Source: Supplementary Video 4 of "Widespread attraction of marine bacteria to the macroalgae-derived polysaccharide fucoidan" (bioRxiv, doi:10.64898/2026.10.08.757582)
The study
The authors use microfluidic assays to measure how motile marine bacteria behave in gradients of fucoidan, a large sulfated polysaccharide from brown macroalgae, and whether it affects their growth.

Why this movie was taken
It follows cell positions over time in a three-inlet gradient generator. Fucoidan in artificial seawater, a bacterial suspension and plain artificial seawater flow side by side (4:1:4; fucoidan from the top inlet, bacteria in the centre). The flow is then stopped and fucoidan diffuses across the channel. Each black dot is one bacterium located by image analysis of phase-contrast frames (10x); there is no fluorescent marker. Single panel, axes in mm (X 0 to 1, Y 0 to 0.9, with 0 at the top). The clock runs from 0 to 600 s, 1 frame per second. The strain is probably Pseudoalteromonas sp. ASV16, and the fucoidan probably from Laminaria hyperborea; the concentration (1, 0.1 or 0.001 mg/mL) is not stated for this file.

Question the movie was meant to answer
Does the distribution of bacteria across the channel change after the flow stops, and if so when and in which direction?

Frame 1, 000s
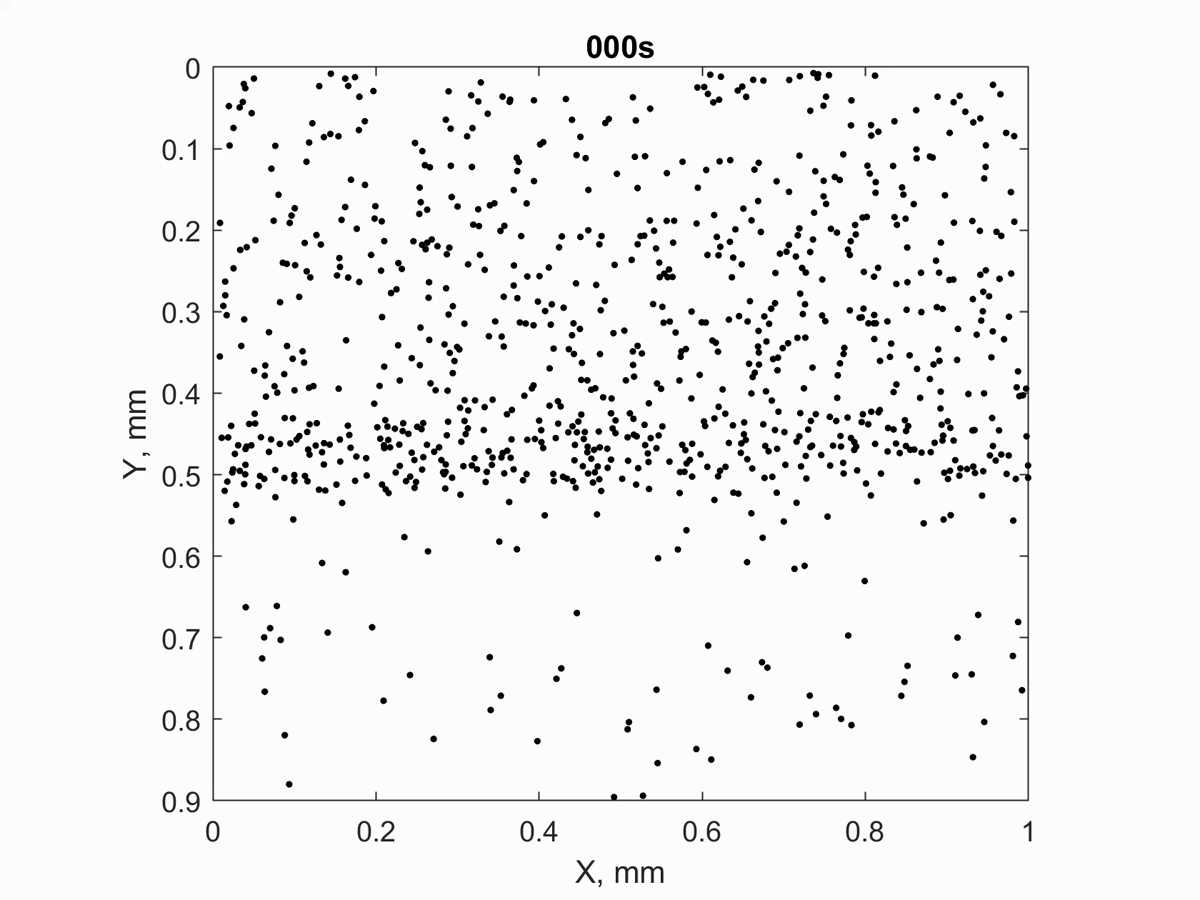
The system is a population of motile marine bacteria, probably Pseudoalteromonas, beside fucoidan, a sulfated polysaccharide that brown algae release. In well-studied flagellated bacteria, receptors compare chemical levels over time and, through a phosphorelay, bias how often the flagellar motor changes direction, so runs up an attractant gradient last longer. Whether these cells respond this way to so large a polymer, or to smaller molecules accompanying it, is what the experiment probes. Once flow stops, fucoidan should spread slowly from its side, while swimmers can cross tens of micrometres within seconds.

At time zero the bacteria still carry the imprint of the flow: the densest band lies at about 0.43 to 0.52 mm, close to the 0.4 to 0.5 mm expected for the central stream. The flanks are already unequal, however. Hundreds of detected cells are scattered through the fucoidan side up to its wall, whereas the plain-seawater side holds only several dozen. Some cells may have entered the fucoidan during flow, but carry-over from an earlier run, uneven streams or particles in the fucoidan counted as cells could also explain this. One frame cannot show swimming or attraction, so later change must be judged against this lopsided start.

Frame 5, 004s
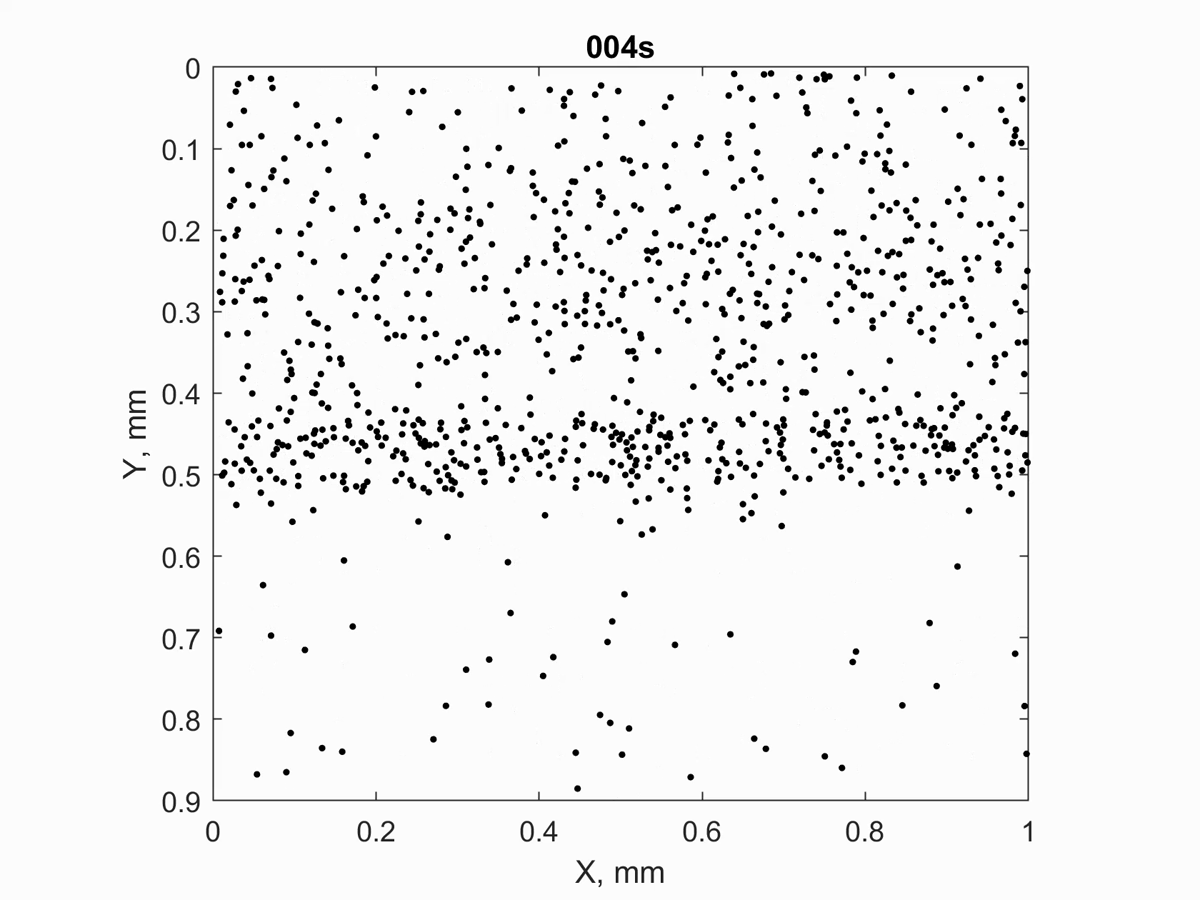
The bacteria have made little net move across the channel yet, though plain seawater may already be losing cells: those beyond 0.58 mm fall from about 64 to 45. Most cells in the central stream stay between about 0.43 and 0.52 mm, and the edge facing plain seawater remains sharp. Four seconds of straight swimming at a few tens of micrometres per second would blur that edge by up to about 0.1 mm, so many band cells are probably slow or non-motile. They slide together along the channel, first at about 15 µm/s and then at about 8 µm/s, and a minority on the fucoidan side slides with them. This fits residual flow dying away, and it has no detectable component toward either wall.

On the fucoidan side, most cells reshuffle instead. The zone beside the band (about 0.33 to 0.42 mm) looks thinner, while 0.2 to 0.3 mm stays crowded. Motile cells moving up-gradient could cause this, but so could detection differences, so it needs to persist. Fucoidan has probably diffused only ten to twenty micrometres, so many band cells may not have sensed it yet.

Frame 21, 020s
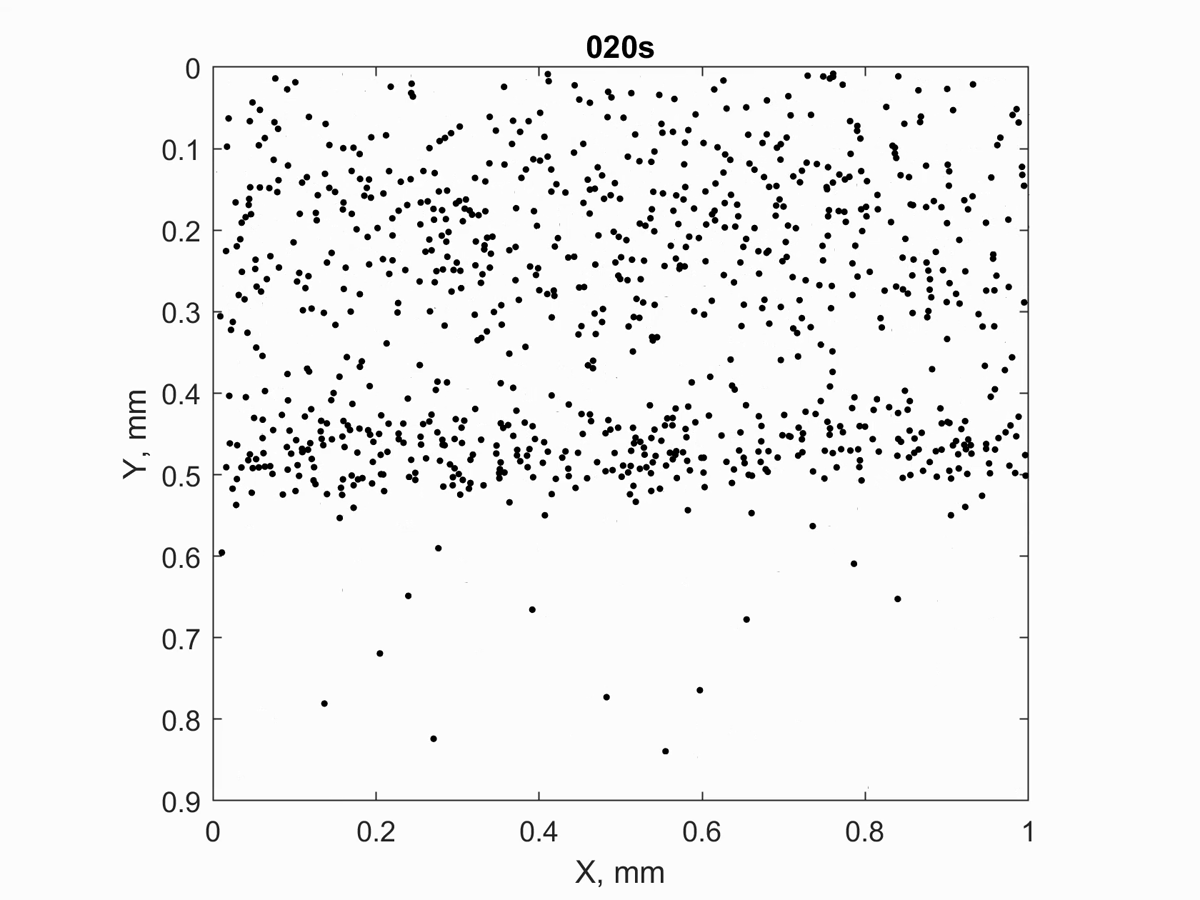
The swimmers have begun to redistribute toward the fucoidan side. On the plain-seawater side, detected cells beyond 0.58 mm fall steadily from about 45 to about a dozen. The thin zone beside the band persists, and the crowded zone beyond it shifts from around 0.2 to 0.3 mm to about 0.13 to 0.28 mm, deeper into fucoidan. Since time zero the fucoidan side has gained about as many cells as plain seawater has lost, some fifty, so most probably crossed rather than swam out of focus. Biased swimming up-gradient would explain both changes. The polymer itself has probably spread only tens of micrometres, so the cells leaving plain seawater may be following faster-diffusing small molecules.

The central band barely changes, because roughly three quarters of its cells hardly swim. Their shared slide along the channel has died away within about ten seconds, as expected when flow stops, and it never carried them appreciably toward a wall. Leftover flow therefore cannot explain the shift. Several cells along the plain-seawater edge occupy the same spots at 4 and 20 s, so some are probably attached. A motile subpopulation thus seems to be moving while the rest stays put.

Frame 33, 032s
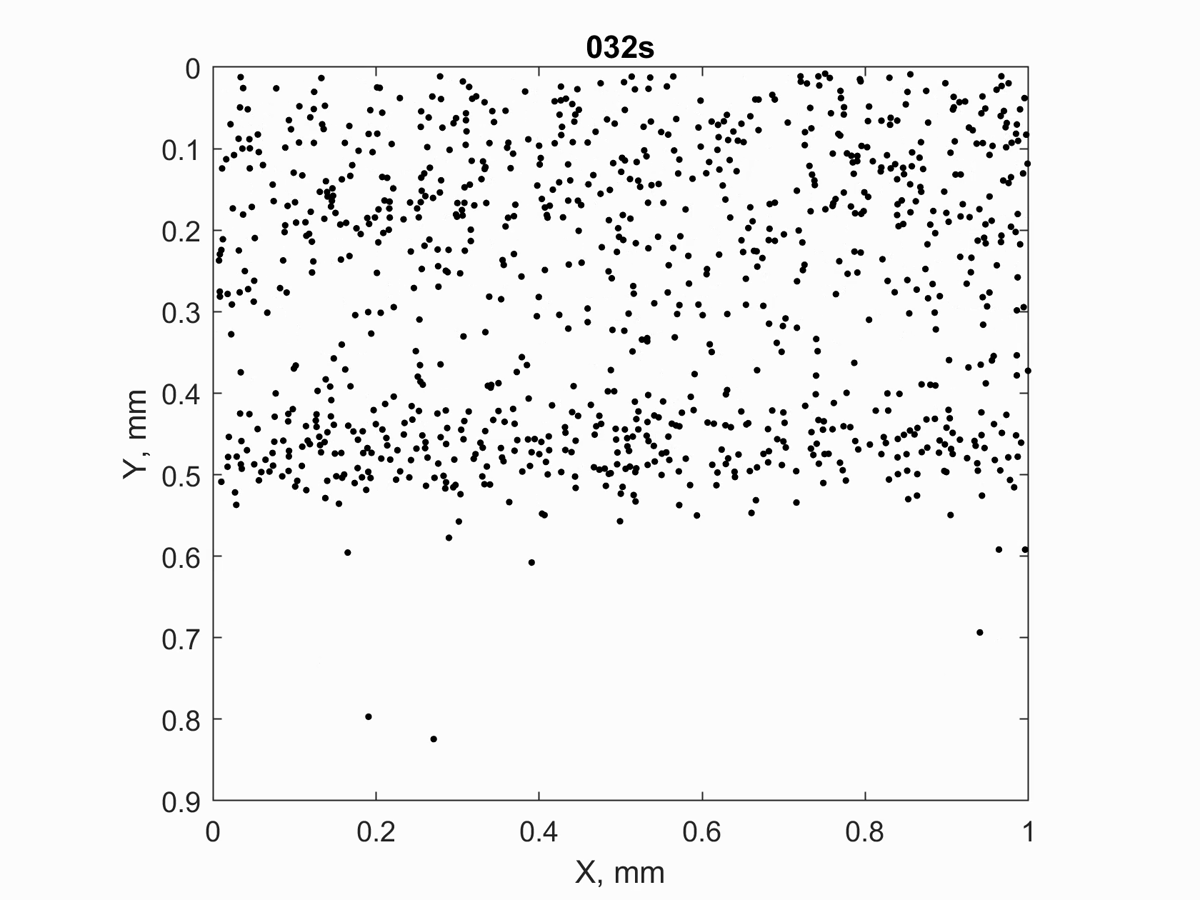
The bacteria on the fucoidan side keep shifting away from the central stream, and the change builds steadily enough to exceed the reshuffling between neighbouring frames. Cells within 0.1 mm of the fucoidan-side wall roughly double, while the zone from 0.2 to 0.3 mm thins, so the crowd now lies at about 0.03 to 0.2 mm. That is a net drift of roughly 5 µm/s, plausible for biased swimming in fast marine bacteria. Cells that hardly swim lie among them and creep toward the wall no faster than about 0.1 µm/s, so residual cross-channel flow is not carrying the crowd.

My earlier appeal to up-gradient swimming still needs qualifying: deep in the fucoidan stream, the slowly diffusing polymer should be nearly uniform, leaving little gradient to climb. Faster-spreading small molecules, or gradients left from filling, could provide one.

The central band holds its place, supporting a weakly motile or attached fraction. Plain seawater empties further, from about a dozen cells beyond 0.58 mm to about seven; one at 0.82 mm stays fixed and is probably stuck.

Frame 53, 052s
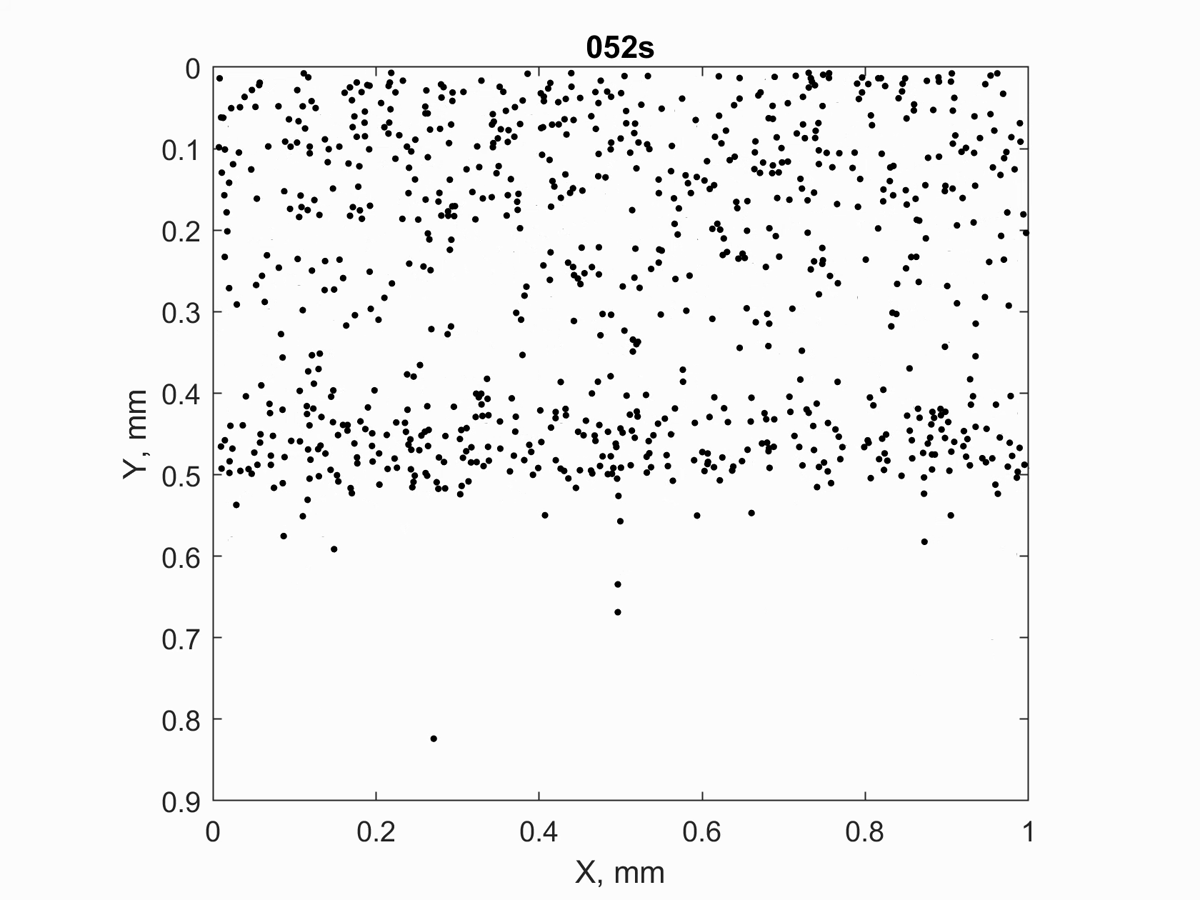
The swimming population keeps shifting deeper into the fucoidan side, but more slowly. More cells now lie within about 0.03 mm of the wall, while the 0.1 to 0.2 mm zone has thinned. Cells reaching the wall would slow the average drift and could accumulate there by swimming along it, a surface effect known in other bacteria that needs no further attraction. Fewer cells are detected on this side overall, so some thinning may be cells leaving focus.

Two small groups, near 0.34 and 0.40 mm, keep their arrangement and creep together along the channel at about 1 µm/s, as do slow cells elsewhere, without moving appreciably toward fucoidan. They are probably passive and carried by slight residual flow, which runs along the channel and not across it. The shift toward fucoidan is therefore the swimmers' own movement.

The central band persists with some thinning, and several cells along its plain-seawater edge have not moved, supporting an attached fraction. Plain seawater stays nearly empty, with only occasional cells entering, so no return migration is evident.

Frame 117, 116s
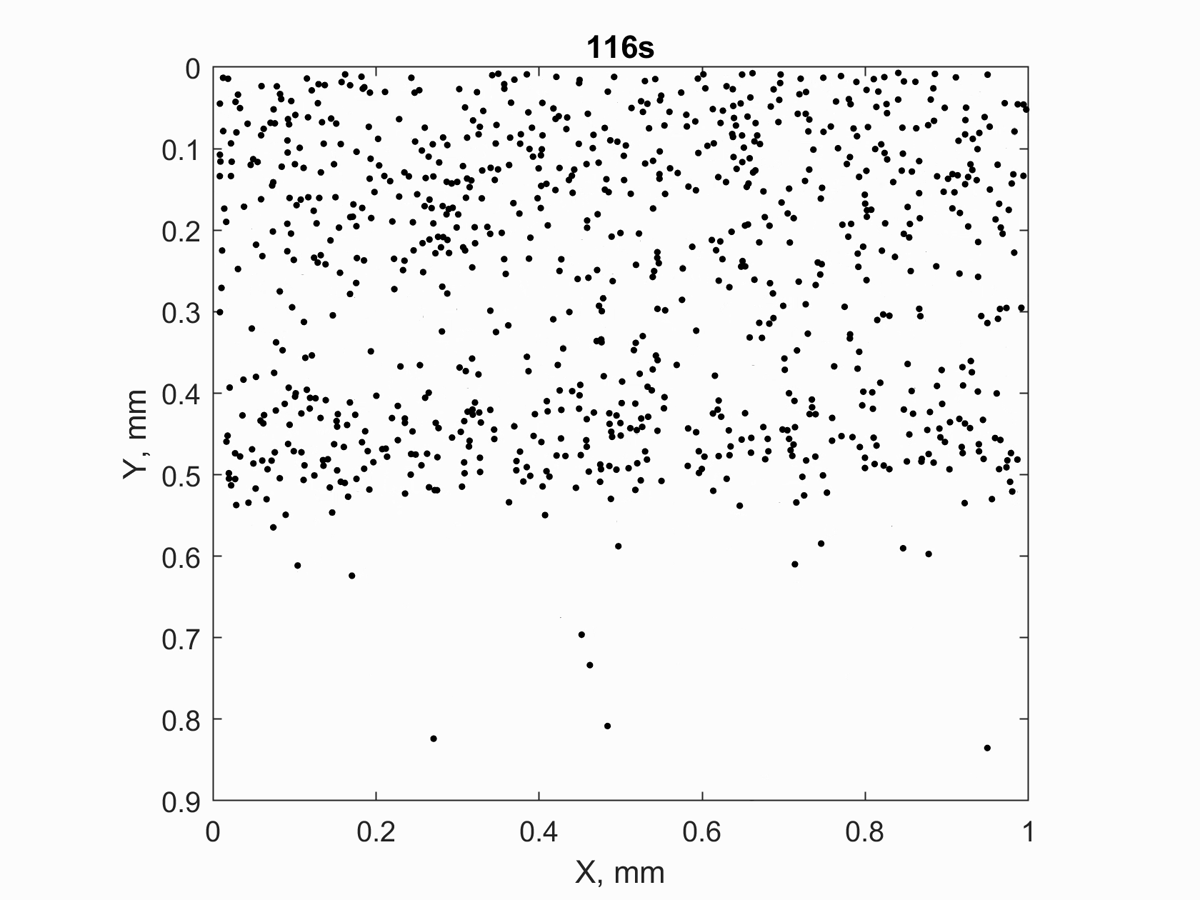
The swimmers go on gathering at the fucoidan-side wall until about 90 s, then begin to spread back. Cells within 0.1 mm of the wall rise from about 180 to more than 200 at 84 to 92 s, then fall back to about 185, while the crowd's inner edge moves from about 0.2 to 0.25 mm. The drift toward the wall was therefore not sustained. Random swimming where fucoidan is nearly uniform would probably even the cells out in this way, without attraction or repulsion; the drop at the wall also argues against lasting trapping there.

The zone from 0.28 to 0.38 mm remains sparse. Up-gradient bias near the diffusing interface could keep it so, but so could slow mixing. The central band continues to thin, from about 245 to 210 cells between 0.42 and 0.53 mm, and most of those left hardly move, so some of its remaining swimmers and slow cells have probably dispersed. In plain seawater, cells beyond 0.58 mm rise from about five to a dozen, with some near the far wall. Swimmers can therefore enter, but the strong asymmetry toward fucoidan persists.

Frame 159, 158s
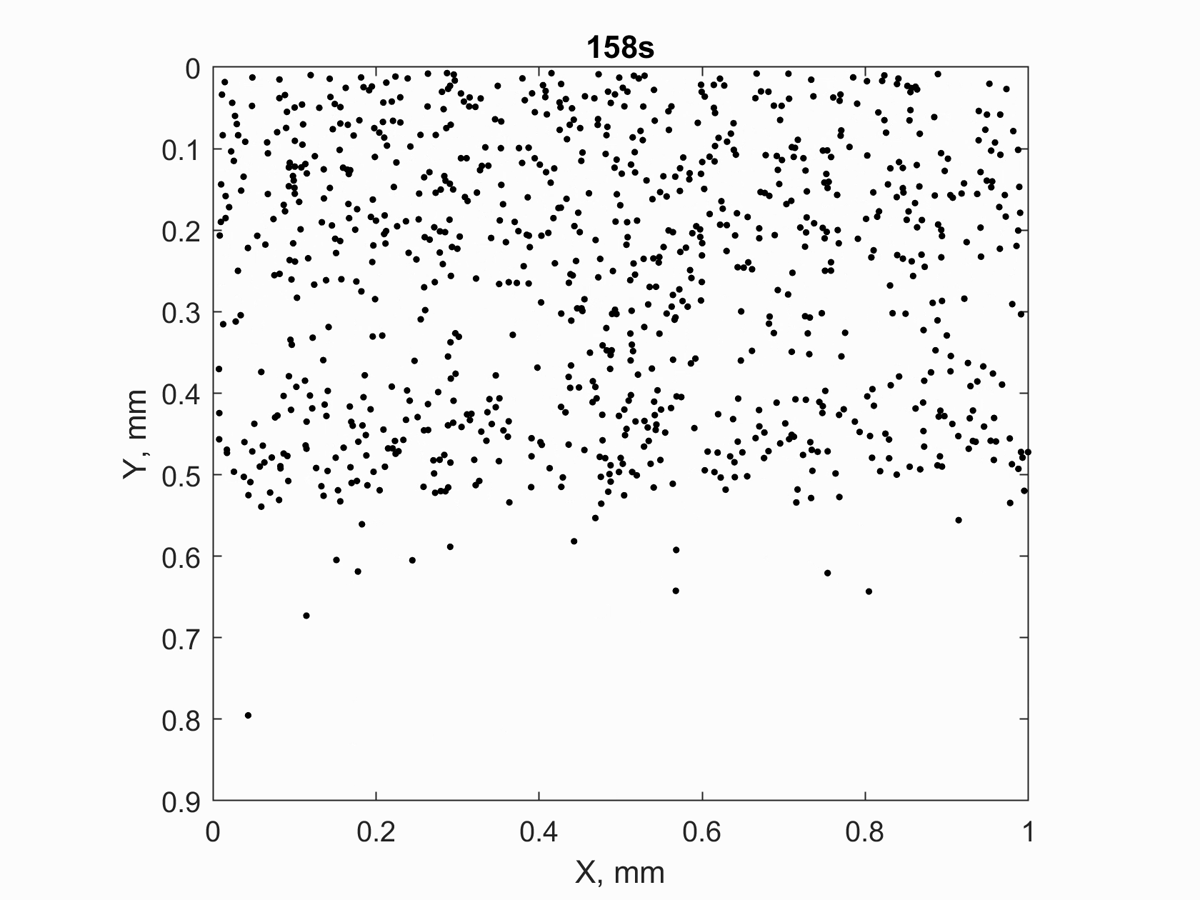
The swimmers continue to spread back from the fucoidan-side wall toward the central band. The crowd's inner edge moves from about 0.25 to 0.27 mm, and cells increasingly occupy the sparse zone at 0.28 to 0.38 mm. That filling is patchy, strongest midway along the channel. Some small groups there and in the band barely move, so part of the bridge is probably slow or attached cells.

Plain seawater still holds only about a dozen cells beyond 0.58 mm. Their positions keep changing, so swimmers do enter, yet they do not build up. Unbiased swimmers would probably have spread much more evenly by now, so the shortage favours a bias toward fucoidan at the interface, although the lopsided start contributes. A small-molecule gradient would be flattening by now, whereas the slow polymer should still be graded over roughly 0.1 mm, which makes the polymer a better candidate for holding the asymmetry, though this is not proof.

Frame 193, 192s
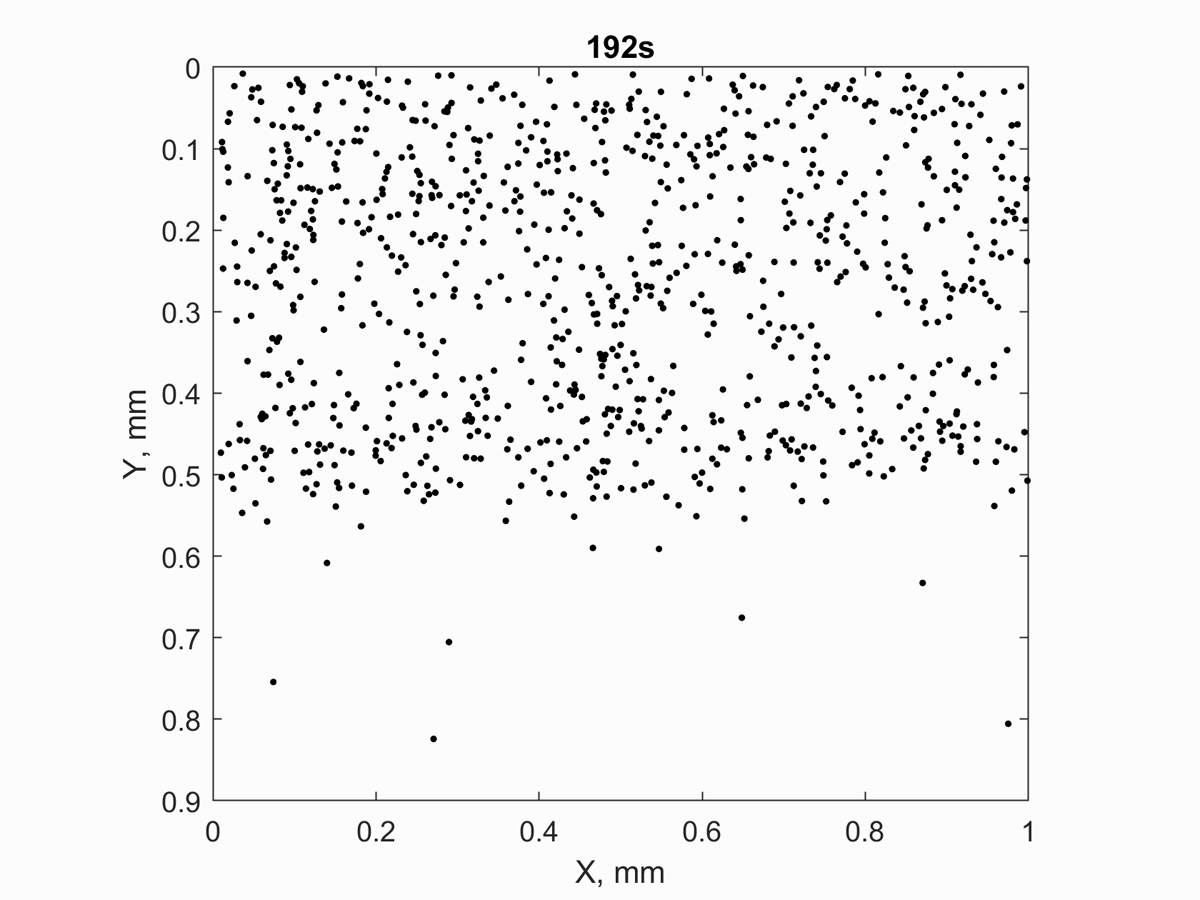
The swimmers are still evening out across the fucoidan side, probably by unbiased wandering where the polymer is nearly uniform. The crowd's inner edge moves from about 0.27 to 0.3 mm, and more cells occupy the sparse zone beyond it, so crowd and band are starting to merge. The filling stays patchy, and a small mid-channel group near 0.35 mm barely shifts, so slow cells still contribute.

The band loosens mainly toward fucoidan, to about 0.37 mm, while its plain-seawater edge stays sharp near 0.53 mm. More than four fifths of the band's cells hardly move, so this edge mainly marks slow cells and says little about swimmers turning back. The swimmers themselves thin out smoothly from about 0.2 mm toward plain seawater, with no peak in the band, which does fit a bias toward fucoidan.

In plain seawater, detected cells beyond 0.58 mm fluctuate between about two and eleven without a trend, so the small rise I reported at 116 s has not grown. Most are transient visitors. One near 0.82 mm reappears in the same spot after going undetected, so it is probably stuck, and a disappearing dot need not mean a departing cell.

